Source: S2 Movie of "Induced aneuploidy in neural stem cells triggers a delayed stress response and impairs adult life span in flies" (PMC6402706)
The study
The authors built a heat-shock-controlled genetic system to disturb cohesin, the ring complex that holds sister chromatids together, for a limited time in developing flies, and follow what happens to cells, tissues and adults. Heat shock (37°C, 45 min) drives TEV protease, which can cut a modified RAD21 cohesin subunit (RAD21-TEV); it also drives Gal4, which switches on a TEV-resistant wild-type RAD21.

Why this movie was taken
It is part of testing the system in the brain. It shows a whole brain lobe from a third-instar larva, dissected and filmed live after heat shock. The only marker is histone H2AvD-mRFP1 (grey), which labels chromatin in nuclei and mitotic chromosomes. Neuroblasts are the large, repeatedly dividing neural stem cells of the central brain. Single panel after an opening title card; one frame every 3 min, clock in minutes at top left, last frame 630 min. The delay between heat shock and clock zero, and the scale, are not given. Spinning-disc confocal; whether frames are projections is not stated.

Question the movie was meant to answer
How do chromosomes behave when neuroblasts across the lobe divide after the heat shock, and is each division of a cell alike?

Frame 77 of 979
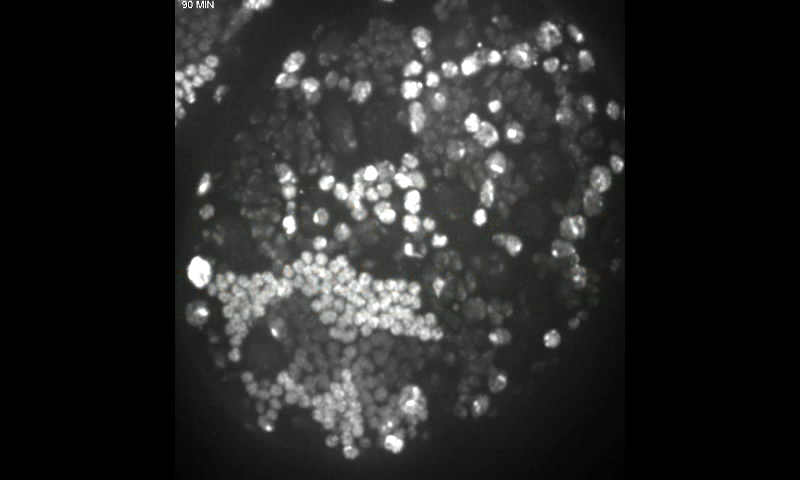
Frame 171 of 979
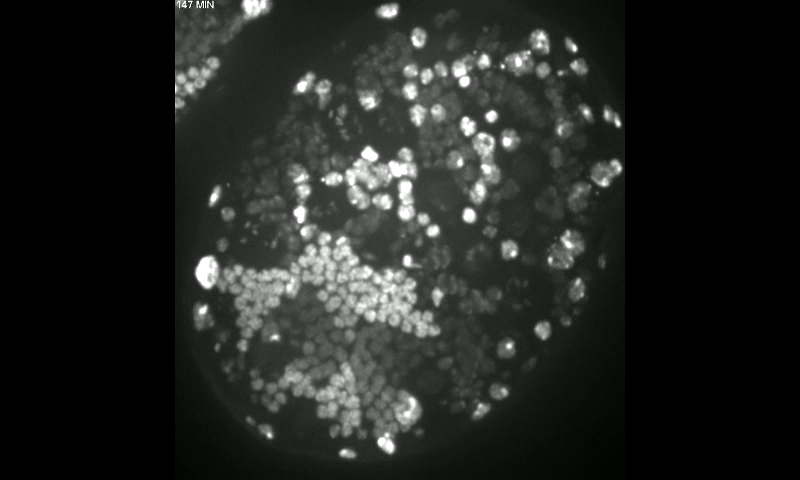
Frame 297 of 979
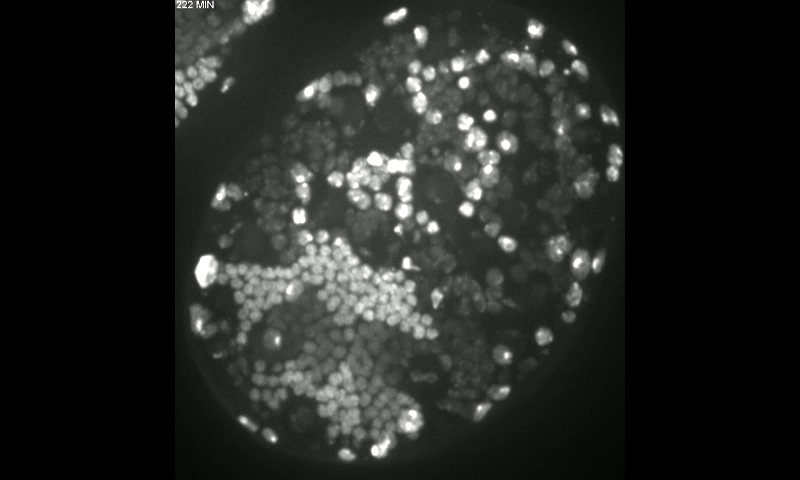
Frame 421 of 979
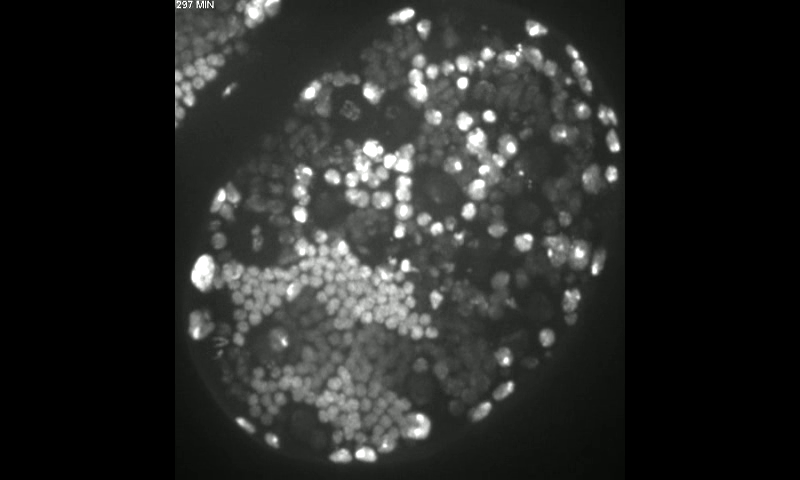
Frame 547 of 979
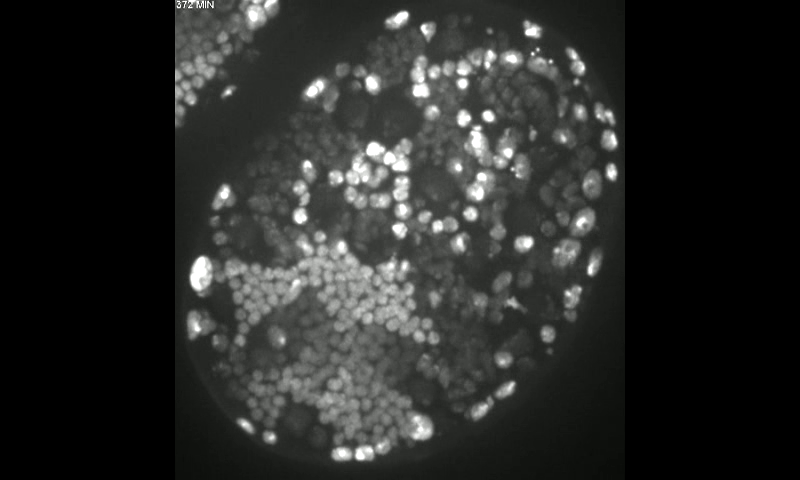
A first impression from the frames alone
Chromatid scatter follows each cell's own cycle, not clock time: one neuroblast is rescued while another still fails. Seen: at 222-231 min the lower medial cell, in its second filmed mitosis, holds a compact bar and parts into two sets. From about 219 to 246 min the lower-lateral cell, in its first filmed mitosis, spreads separate H2AvD-mRFP1 pieces and two loose groups. Both cells are in one lobe with one heat-shock history. Known: cohesion is established in S phase. Inference: the late cell had replicated before TEV cleavage and waited in G2, so new TEV-resistant RAD21 could not help it. This natural internal comparison argues against the whole lobe simply recovering with time after heat shock. An alternative is that this cell expressed less or later rescue protein.

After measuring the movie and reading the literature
Scattering stem cell had probably already divided once
In one fly brain lobe, one neural stem cell lined up its chromosomes while another scattered them minutes later, but a division had already been seen at the scattering cell's position, so the pair does not show that a late cell-cycle position prevented rescue and fits the uneven rescue that the paper already counted.

The decisive test came out incomplete, so it goes first: I could not prove by tracking that the lateral cell's early and late divisions belong to one nucleus. A spot tracker runs from 111 to 147 min and then fails, just after an image jump.

The first reader compared two neural stem cells in one lobe. At 222-231 min the medial cell forms a bar and splits into two tight masses; at 234-243 min the lateral cell shows five or six separate pieces and two loose groups. Both are real. With equal thresholds the lateral chromatin spreads to a radius of up to 9.2 px, the medial bar to at most 6.7.

The inference needs the medial cell to be in its second mitosis and the lateral in its first. The medial half holds: its first filmed mitosis is scattered. The lateral half does not stand. In its void a diffuse nucleus vanishes by 93 min, condensed spots appear at 99-108, and a compact mass at 111-114 fades into a small nucleus. That is a mitotic exit, mostly out of plane and easy to miss in stills. If it is the same cell, the interval is about 129 min, against 126 for the medial cell.

Counting the lobe by eye, 7 of 8 readable first divisions scattered and all 8 began by about 165 min; 5 of 6 readable second divisions were compact, the lateral being the sixth. These counts cut both ways: scatter is typical of a first division, but a first division starting at 219 min would be unusually late. I put an unrescued second division at about 70% and the first reader's version at about 20%. Even then, waiting in G2 would be untested, because there is no replication marker or RAD21 reporter.

So the pair does not separate cell-cycle position from clock time. What is seen is one aligned and one scattered division in one lobe; why rescue failed is untested.

The paper already reports this mixture: about 60% fully and 20% partly rescued second divisions (Fig 2B; Fig 4E; S1C Fig). S1C appears to show this lobe, apparently with both cells circled. The proposed rule is printed for wing discs and supported there by S3B Fig. Mosaic neuroblast outcomes near a cohesin threshold are known from PMC6168270. S1 Movie shows the standard course in one cell.

The contrast is real; the division count behind its interpretation is unsupported, and what remains is ordinary.

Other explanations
1) First reader: a different or late G2 cell in its first post-shock mitosis. For: scatter is typical of first divisions; failed tracking and image jump allow a stacked second neuroblast to have entered the plane. Against: mitotic exit at that position; 0 of 8 readable first divisions began after about 165 min; interval matches. No S-phase marker, so even a true first division would not show G2 waiting. About 20%.
2) Slow alignment or cohesion fatigue of a still-cohered plate. For: brick-shaped at 228-231 before dispersing. Against: only about 24 min in mitosis, 5-6 pieces. About 7%.
3) View angle or optical section makes a normal plate look scattered. For: modest radius difference, thin section likely. Against: separate pieces at four consecutive times and two loose groups. About 3%.
Sub-variant of the best explanation: TEV acted late in this cell, its visible first mitosis being short (about 18 min against about 36 in the medial cell). Untested, since most of that division is out of plane.

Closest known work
PMC6402706 (source, opened): mixed second-division outcome in neuroblasts and the post-replication rule (wing discs). What remains new is only a comparison of two named cells, and that comparison is not secure.
PMC6168270 (opened, passages): graded cohesin removal in Drosophila; near about 80% loss neuroblasts are mosaic (16% full sister separation, about 39% abnormal metaphase). Same cell-to-cell variation; no delayed rescue.
PMC2258333 (opened, passages): origin of TEV-cleavable Rad21 in flies; no delayed rescue in the passages read.
PMC4991795 (abstract only): sister alignment in G2 can persist with little cohesin.

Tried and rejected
Spot tracking to link the lateral mitoses: failed at 150-174 min, so my earlier statement that the spot could be followed is narrowed to an impression by eye. Automatic nucleus tracker and fixed-box intensity: contaminated by bright neighbours. Fixed-threshold shape: unequal thresholds, replaced. Search for a true late first division: the one candidate (x 448, y 204) showed no clear mitosis from 90 to 630 min. A scattering-like figure at 294-297 min (x 213, y 349) could not be given a division number. Searches 18-20, 24, 25 found no paper with the same paired comparison.

